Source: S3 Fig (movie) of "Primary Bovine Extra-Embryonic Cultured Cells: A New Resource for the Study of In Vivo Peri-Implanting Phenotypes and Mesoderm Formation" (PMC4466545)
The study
The authors isolate three extra-embryonic cell types (trophoblast, endoderm, mesoderm) from day 18 cattle conceptuses, three days before implantation, culture them, and compare their gene expression, adhesion, growth and shape with the same cell types dissected directly from the tissue.

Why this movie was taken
It is part of the description of cultured bovine extra-embryonic mesoderm cells (bXMCs), recorded by time lapse for the World Cell Race 2011, in which cells are placed on tracks of fibronectin. The cells are primary and no genetic change or drug is mentioned. The image is a single greyscale transmitted-light view (it looks like phase contrast, but the method is not stated); no fluorescent marker is mentioned. The printed clock, read as hours:minutes:seconds, runs from 00:00:00 to 16:30:00 over 100 frames, about 10 min per frame if evenly spaced. No scale bar is given, and the position and width of the track are not stated.

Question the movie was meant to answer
Does an individual bXMC move on a fibronectin track, and if so, how, how fast, and with what changes in shape?

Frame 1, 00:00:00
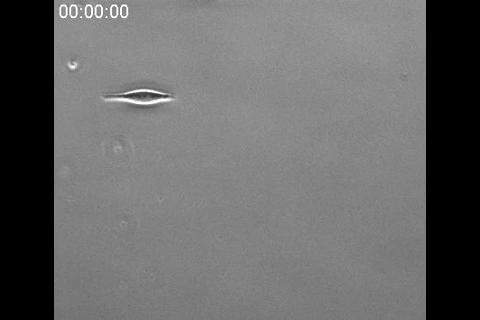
A single bovine extra-embryonic mesoderm cell sits attached and stretched on what is probably a fibronectin track, with no neighbour in contact. In the day 18 conceptus, this tissue spreads between trophoblast and endoderm before implantation, so motility is a plausible part of its normal work. In other mesenchymal cells, integrins grip fibronectin and link it to actin; actin polymerisation pushes the front forward, new adhesions hold it, and myosin II contraction pulls the body and releases the rear. A narrow track reduces this to one dimension: the cell can advance, stall or reverse. The experiment asks which it does, how fast, and how its shape changes with each step.

At the start the cell is a spindle, its body drawn out into two opposed processes along one straight axis, as expected if adhesion is confined to a strip, although the track itself cannot be seen and mesenchymal cells can also be spindle-shaped without one. The strong phase-like halo along both flanks suggests a thick, narrow body under tension rather than a flat, spread one. One process is longer and thinner, the other short and tapered, with no broad lamellipodium evident at either end. The long process could be a trailing tail, but one frame cannot establish polarity or movement.

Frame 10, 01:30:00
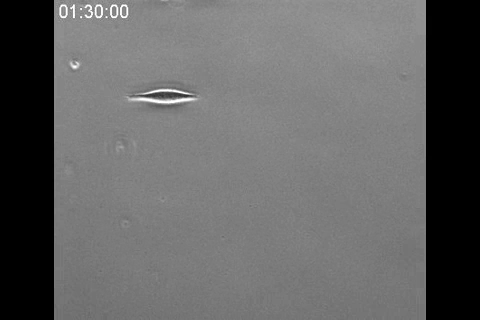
The mesoderm cell is migrating persistently, with its shorter, tapered end leading and its long thin process trailing, so the first note's tentative reading of that process as a tail holds. Over 90 minutes it advances by roughly 0.3 of its own length, well beyond the slight drift of the nearby debris, without a visible stall or reversal. It stays on one straight line, which strengthens the case for a confining fibronectin track.

Front and rear advance at nearly the same rate, about 0.2 cell lengths per hour, and cell length hardly changes. Protrusion and tail release are therefore closely coupled, unlike the stretch-and-snap cycle of some fibroblasts, whose rear sticks and then recoils. Probably small actin-driven extensions at the narrow tip gain new integrin adhesions while myosin II keeps detaching the rear, though neither is visible here. The thin, blunt tail is only slightly shorter by the end, so the cell carries its front-rear asymmetry of shape along as it moves.

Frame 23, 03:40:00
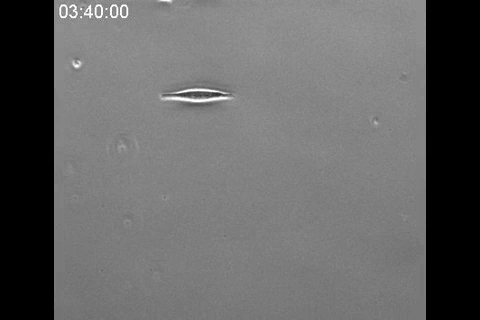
The mesoderm cell keeps its polarity and crawls on in the same direction, advancing about 0.45 of its own length in 130 minutes after allowing for slight drift. That is roughly 0.2 cell lengths per hour, matching the earlier pace, with no visible stall, turn or reversal. No neighbour is in contact, so the cell is sustaining direction without pushing or pulling from another cell.

Its two ends are not perfectly matched. Until about 03:10 the front gains on the rear (about 0.21 against 0.18 lengths per hour), so the cell stretches by roughly 5%; from 03:10 to 03:40 both ends speed up and the rear catches up slightly, moving about 0.16 lengths. The narrow, blunt-ended tail persists throughout. Probably some rear adhesions hold while the front extends, then detach over tens of minutes as myosin II and the stored tension pull on them, since no sharp recoil is seen at this sampling. No broad lamellipodium forms, so the advance probably depends on small extensions at the narrow tip.

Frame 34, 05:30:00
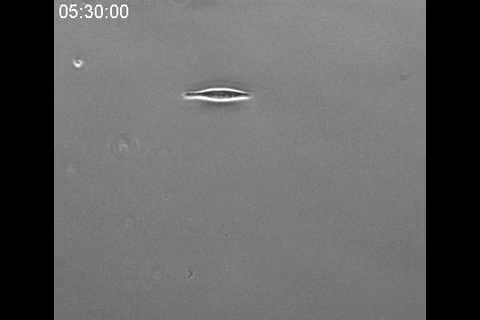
The mesoderm cell keeps its direction but slows, and by the end its leading tip has almost stopped. Until about 04:20 it holds its earlier pace of slightly over 0.2 cell lengths per hour, with both ends moving together. From 04:20 to 05:00 the rear slows first, to about 0.1 lengths per hour, while the front still extends at about 0.14. Then the balance flips: from 05:00 the front creeps at only about 0.06 lengths per hour while the rear draws in at about 0.2. Net advance, corrected for drift, is about a quarter of its length in 110 minutes.

The late rear retraction against a nearly stalled front shortens the cell by roughly 5%. Myosin II is therefore probably still drawing the rear forward while protrusion or new adhesion at the tip has weakened; locally poorer fibronectin could do the same. Since the rear slowed before the front, a rear that held on and loaded the tip is another possibility. The cell stays on one axis with its narrow tail and no broad lamellipodium.

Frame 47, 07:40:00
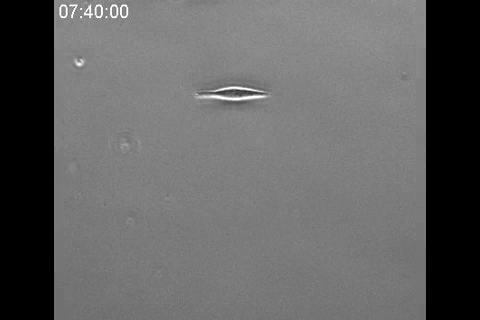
The mesoderm cell keeps its direction but now advances in two phases, pulling in its rear first and then pushing out its front. Until about 06:40 its front creeps at only about 0.05 cell lengths per hour, continuing the near-stall that began around 05:00, while its rear advances about twice as fast, so the cell shortens by roughly 5% to its shortest so far. After 06:40 the rear slows; the leading tip picks up and from 07:00 extends at about 0.2 lengths per hour. By 07:40 the cell is about 6% longer than at its shortest, only slightly longer than at 05:30, with a longer, sharper leading process and the narrow tail still in place.

Probably myosin II contraction dominated while protrusion lagged, then actin polymerisation and new integrin adhesion at the tip recovered; a patch of poorer fibronectin, now crossed, could explain the same sequence. The thick body moves forward with the rear, rests briefly around 06:40 to 07:00, then follows the tip. The two ends are thus taking turns in a mild inchworm-like alternation, although the rear shows no snap.

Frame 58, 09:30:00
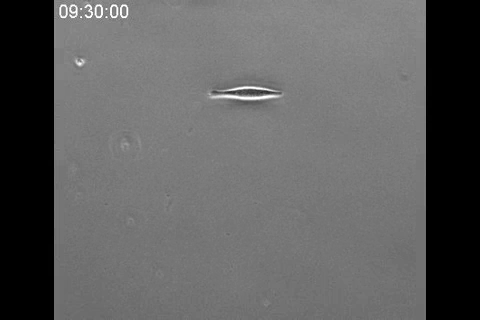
The mesoderm cell keeps advancing by letting one end pause while the other moves. The tip first extends at about 0.2 cell lengths per hour until 08:00, then slows sharply until about 08:40. The rear moves up by about 0.1 lengths by 08:20, so over these 40 minutes the two ends cover about the same distance and cell length hardly changes. The rear then holds almost still until about 09:10 while the tip resumes, stretching the cell by about 5%. By 09:30 the rear has begun to move again and the front has almost stopped.

Probably the rear integrin adhesions hold while actin-driven extension builds tension, until myosin II and that tension together detach them. The rear step is only about 0.1 lengths, so adhesion is probably moderate, although a brief recoil could be missed at this sampling. Net advance is nearly 0.2 lengths in 110 minutes, about half the early pace, so pauses at alternate ends now slow the cell without reversing its polarity.

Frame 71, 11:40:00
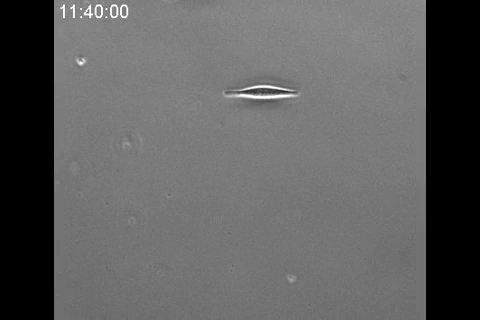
The mesoderm cell keeps crawling the same way, with its front extending almost continuously while its rear follows in small steps. After correction for drift, the leading tip gains about 0.2 cell lengths in 130 minutes, or 0.1 per hour, without a long pause. The rear keeps pace with it until about 10:10, moves up by roughly 0.1 lengths by 10:40, holds to about 11:00, and shifts by a smaller amount before 11:20. The first step shortens the cell by about 6% and the second by only 2 to 3%, and the continuing front advance restores its length.

The leading tip therefore need not pause for the rear to move. Probably actin polymerisation and new adhesion proceed steadily at the tip, while rear integrin adhesions hold until tension from myosin II loosens them. In other cells on fibronectin lanes, a moving state with a nearly steady front and an oscillating rear is well described (PMC11062138), and this resembles it. The thick body moves forward with the tip, and the narrow tail persists. The pace remains about half the early rate, perhaps through weaker protrusion or altered adhesion, but polarity is intact.

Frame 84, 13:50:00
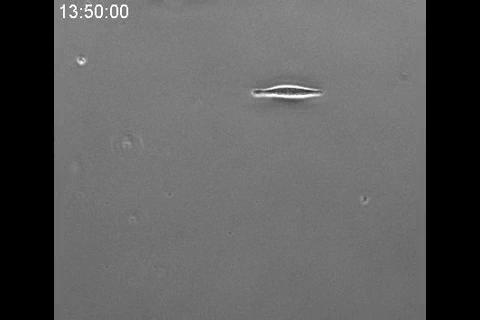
The mesoderm cell speeds up again, regaining much of its early pace without changing direction. It advances about a third of its length in 130 minutes, or roughly 0.15 lengths per hour, so the slow phase was at least partly reversible.

The leading tip extends fairly steadily, while the rear first repeats its stepping: it barely moves until 12:00, gains about 0.1 lengths by 12:20, then nearly holds until 12:40. After that the two ends advance together at about 0.17 lengths per hour each, so the cell keeps its length, and over the whole interval it changes little. The narrow tail remains.

Steady actin-driven extension and new adhesion at the tip probably continue throughout, and the later change lies both in a faster front and in a rear that no longer pauses for long, as if its integrin adhesions detach more readily or myosin II pulls harder. Better fibronectin ahead could also account for the faster front. With no reversal or sharp recoil seen, rear release alters the rhythm but does not disturb polarity.

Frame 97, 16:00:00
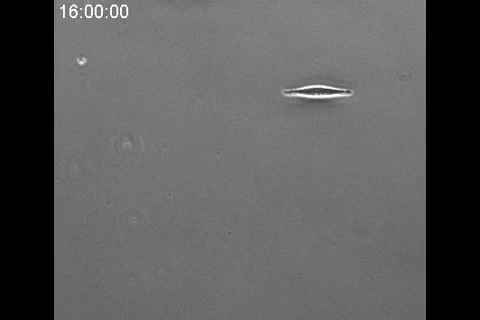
The mesoderm cell is now back to its early pace of about 0.2 cell lengths per hour, still in the same direction, and makes its fastest rear movement so far. It advances nearly 0.45 of its length in 130 minutes by moving its front, rear and thick body partly in sequence.

The leading tip extends throughout. The rear moves up at first, then nearly stops from 14:10 to 14:30. Around 14:30 to 15:00 the thick body lags behind the tip, leaving a longer thin leading process. From 15:00 to 15:40 the rear then surges by almost a quarter of the cell's length, at about 0.4 lengths per hour, while the front also quickens to about 0.26; the tail visibly shortens and the cell contracts by roughly 6%. From 15:40 the rear slows while the thick body and tip move on together.

Probably new adhesions along the leading process hold firmly while rear integrin adhesions let go, so that myosin II and stored tension draw up the rear and the bulky body, which probably holds the nucleus. The surge is spread over several frames and so is not a single snap. The rear pauses show that stepping persists even at full speed.

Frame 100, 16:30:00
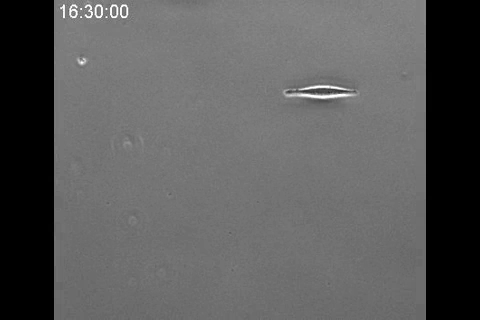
The mesoderm cell ends the movie still polarised in its original direction and partway through another stretching phase. Its rear makes a small step of about 0.03 cell lengths by 16:10, then does not advance further. The leading tip keeps extending, but at only about 0.09 lengths per hour, so the cell finishes roughly 3 to 4% longer, near the measurement limit. The thick body moves up by about 0.06 lengths, leaving a longer, more distinct tail.

Probably adhesion and contractile pull toward the front carry the body forward while rear integrin adhesions hold, loading the tail until they release. That release is not seen before the recording stops.

Summing the intervals, the cell travels about two and a half of its own lengths in 16.5 hours, averaging about 0.15 per hour, with no visible reversal. It stays a narrow spindle and changes length only modestly. Without a scale bar the speed cannot be given in micrometres, and one cell cannot show how typical this behaviour is.

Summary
A single bovine extra-embryonic mesoderm cell crawls along one straight line, with no neighbour in contact, for the whole 16.5 hours. Probably actin polymerisation extends its narrow tip, integrins grip fibronectin there, and myosin II draws the body forward and helps detach the rear; none of these molecules is visible. Until about 04:20 the cell advances at roughly 0.2 cell lengths per hour, with both ends fairly closely coupled. It then slows to about half that until around noon on the clock (12:00). The slow phase begins with a near-stall of the tip, from about 05:00 to 06:40, while the rear draws in. Afterwards the ends move partly out of step: the rear holds, then steps forward by about a tenth of a length, while the tip usually keeps extending but slows or pauses at times. From about 12:00 it speeds up, and by 14:00–16:00 it is back near its early pace, with the fastest rear movement of the movie at 15:00–15:40. It ends stretching slightly, with its rear held. The spindle shape, narrow tail and polarity persist, and length stays within about 10% of its usual value.

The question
Yes, this cell moves. It travels about 2.5 of its own lengths after allowing for drift, averaging roughly 0.15 lengths per hour, without visible reversal. It moves as a narrow spindle with a mild inchworm rhythm and no broad lamellipodium. The frames at 00:00, 03:40, 09:30, 13:50 and 16:30 show the steady displacement and nearly constant length; the intermediate frames at 05:00–09:30, 10:10–12:20 and 14:10–16:00 show the alternation of ends. The movie answers the question partly: movement, manner and shape are clear, but without a scale bar speed is only relative. The unseen track leaves fibronectin guidance inferred, and one cell cannot represent bXMCs generally.

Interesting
First, the cell keeps one direction for 16.5 hours without contact. This could mean a stable internal front–rear polarity, or a graded track. In fibroblasts, aligned fibronectin lines alone favour a uniaxial shape and persistent movement (PMC6481732). I am sure of the persistence, unsure of the cause. Track many cells moving both ways on uniform tracks, and image Rac activity and centrosome position.

Second, the slowing reverses spontaneously. It could reflect uneven fibronectin or changing contractility, or a switch between internal states: MDA-MB-231 cells on fibronectin lanes change spontaneously between moving at steady length and moving with an oscillating rear (PMC11062138). I am fairly sure of the speed change. Label the fibronectin, see whether successive cells slow at the same place, and image myosin II.

Third, the body appears to narrow progressively, by about 7% after the first two hours and about 15% from roughly 12:30 onward, with length almost unchanged. It could be continued adaptation to the track or altered height or volume. My confidence is low: a nearby stationary particle stays about equally sharp, which argues against focus drift, but the halo blurs the cell's edges and the change is only about two pixels. Measure height and volume by quantitative phase or confocal imaging, with paxillin labelled to follow adhesions.

